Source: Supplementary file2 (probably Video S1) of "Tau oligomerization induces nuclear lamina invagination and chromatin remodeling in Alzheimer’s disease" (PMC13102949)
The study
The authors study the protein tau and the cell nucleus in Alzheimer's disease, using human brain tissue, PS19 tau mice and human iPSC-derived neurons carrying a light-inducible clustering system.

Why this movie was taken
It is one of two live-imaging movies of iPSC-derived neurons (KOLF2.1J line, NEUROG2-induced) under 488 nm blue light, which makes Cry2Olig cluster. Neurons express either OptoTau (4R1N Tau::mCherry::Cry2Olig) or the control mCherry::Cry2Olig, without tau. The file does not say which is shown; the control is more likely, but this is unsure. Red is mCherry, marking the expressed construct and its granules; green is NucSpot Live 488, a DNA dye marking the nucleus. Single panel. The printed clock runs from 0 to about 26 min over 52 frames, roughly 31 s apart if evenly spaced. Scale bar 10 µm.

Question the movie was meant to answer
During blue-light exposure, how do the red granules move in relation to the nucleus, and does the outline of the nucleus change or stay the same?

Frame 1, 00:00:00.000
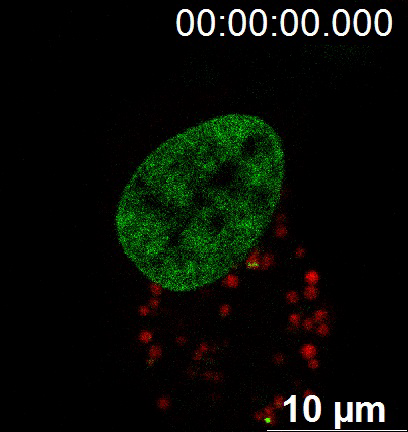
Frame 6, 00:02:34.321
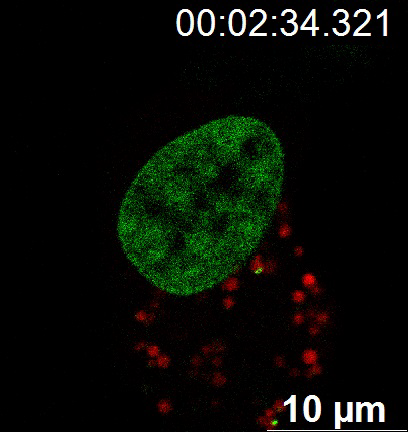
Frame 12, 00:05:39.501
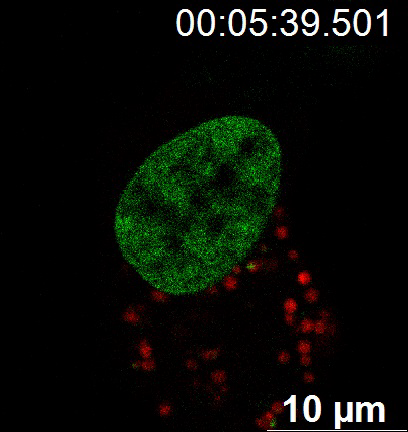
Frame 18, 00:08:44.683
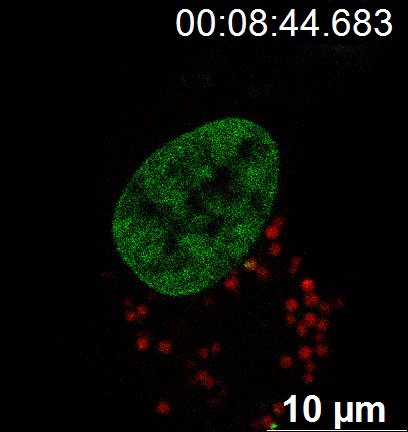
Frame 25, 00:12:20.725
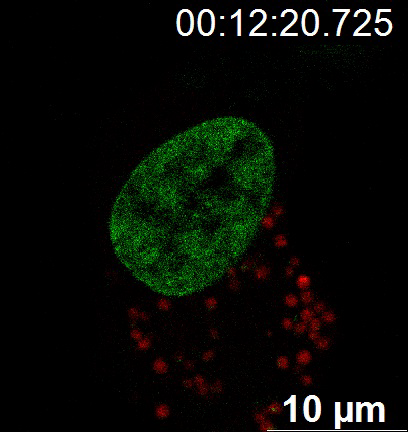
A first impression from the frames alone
The construct is already granular at time zero, with almost no diffuse mCherry, and 26 min of light adds no clear growth. Seen: round granules of fairly uniform size (about 0.7 µm) are present in the first frame, with near-black cytoplasm between them. They do not clearly gain in number or size. Known: Cry2Olig clustering should draw on a dispersed pool within seconds to minutes, and repeated collisions of liquid-like clusters tend to give mixed sizes. Inference: the granules could be membrane-bound compartments (lysosomes or autophagosomes holding mCherry), or the pool could have been fully clustered before the clock started. If they are lysosomes, this movie does not test clustering, and the smooth nucleus is not a measure of what clusters do. This affects how it serves as a control.

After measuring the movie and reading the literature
Red granules already there before the light movie
In a movie of a neuron in which blue light should cluster a red test protein, the protein is already in round granules in the first frame and they do not become wider over 26 minutes, so the movie does not show light making them.

What the granules are made of is untested: there is no image before blue light, no dark recovery and no lysosome label. What follows separates what is seen from what is inferred.

The neuron carries mCherry::Cry2Olig without tau; the supplement names it as the control. Such a protein should start dispersed and cluster in blue light. Others recorded that in the same CRY2 mutant: diffuse before light in COS7 cells, clustering half-time 56 s, and dispersed in the dark in zebrafish muscle and motor neurons.

Here the first frame already holds about 25 round granules roughly 0.7 µm wide. The same start is seen in 2 of 2 movies and 8 of 8 cells printed at 0 min in Fig 4b, which probably include the movies. The paper shows this without remark, while its schematic draws separate molecules before light.

In this cell the typical width does not grow, 0.69 to 0.66 µm, and a 10% gain would have been detected. Brightness is a weaker test. Summed red falls 31%, but with 30% bleaching a 15% gain would look almost the same. Granule number rises to 29 per frame at mid-movie before falling, and one granule may have grown by fusion. The dim cytoplasm, up to a quarter or a third of the in-plane signal, is not drawn down, which argues against visible recruitment.

Two explanations remain close. Lysosome-like bodies filled with acid-stable mCherry, a known trap, suit the narrow size spread and position; I give them 42%. Clusters formed during handling or 488 nm focusing, before the clock, suit the fast kinetics; fixed control cells that look diffuse at 0 min and light-responsive OptoTau lysates favour a working light switch. I give this 38%. Light-independent aggregates get 12%. A test for fusion was inconclusive: of 32 lasting contacts, 14 came apart and 15 ended with one partner lost.

The consequence is limited. This smooth nucleus shows that existing granules did not dent it in one cell over 26 min; it does not show what newly forming clusters do. The paper's comparison of nuclear shape stands as measured, but the live granules lack a recorded before-state. Imaging at 561 nm before any blue light, then dark recovery and LAMP1 or LysoTracker, would settle it.

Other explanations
1. Cry2Olig clusters formed before frame 1 by room light, handling or 488 nm focusing on NucSpot: about 38%. For: CRY2olig clusters with a 56 s half-time after one 1 s pulse; Methods passages read name no dark handling, only 'without prolonged blue-light exposure'; fixed controls are diffuse at 0 min and more punctate at 60 min in Fig 5a; in lysates TOMA2 pulls down far more OptoTau at 60 than 0 min (Fig 7c), so that construct is light-responsive in bulk. Against: narrow size spread here. The exposure itself is not documented.

2. Light-independent cytosolic aggregates from overexpression: about 12%. Against: CRY2olig fusions are diffuse in the dark in COS7 and zebrafish cells, at possibly different expression.

3. Light-driven gain during the movie hidden by bleaching or focus loss: about 10%, can coexist with the others. A 15% brightness gain is not excluded. Against: diffuse signal is not drawn down and width is flat.

4. Autofluorescent lipofuscin: under 5% for the control, where granule green away from the nucleus has median 2 of 255. Less clear in the OptoTau movie (median 7, mean 21).

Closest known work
Nearest: PMC7035286 (opened). mRFP1-CRY2olig, nearly the same no-cargo construct, is dispersed in the dark in zebrafish muscle and motor neurons and forms clusters of varying size in light. What is left as new here: in human iPSC neurons the control is granular at the first frame.
PMC5601944 (opened): mCherry-CRY2olig diffuse before light in COS7, half-time 56 s; onset recorded.
PMC5482817 (opened): CRY2olig clusters after 1 s of light, disassembles after withdrawal.
PMC3931630 (opened): mCherry persists in lysosomes; cites Katayama 2008, which I did not open. No Cry2.
PMC13399571 (opened): mCherry alone in LysoTracker/LC3-positive granules, HeLa and HepG2. No Cry2, no neurons.
PMC11709531 (abstract): CRY2-tau inclusions less frequent without light, absent with backbone alone; the control here is granular.
The earlier OptoTau paper (source ref 34) was not found in the open set.

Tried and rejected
Fusion test: inconclusive (32 lasting contacts: 14 separate, 15 end with one lost, 3 unresolved), so an earlier claim that neighbours mostly stay separate is withdrawn. Brightness as proof of no growth: withdrawn; bleaching can mask a 15% gain. Width as a test of growth: kept, with control. Visible recruitment from the diffuse pool: not seen. Early burst: none. Tau-specific granules: rejected, this is the no-tau control and 4 of 4 printed controls have them. Mobility as identity test: MSD 0.08 µm² at 31 s and 0.65 µm² at 6 min does not discriminate. Red in the nucleus: follows the green mask, probably colour leakage (inference).

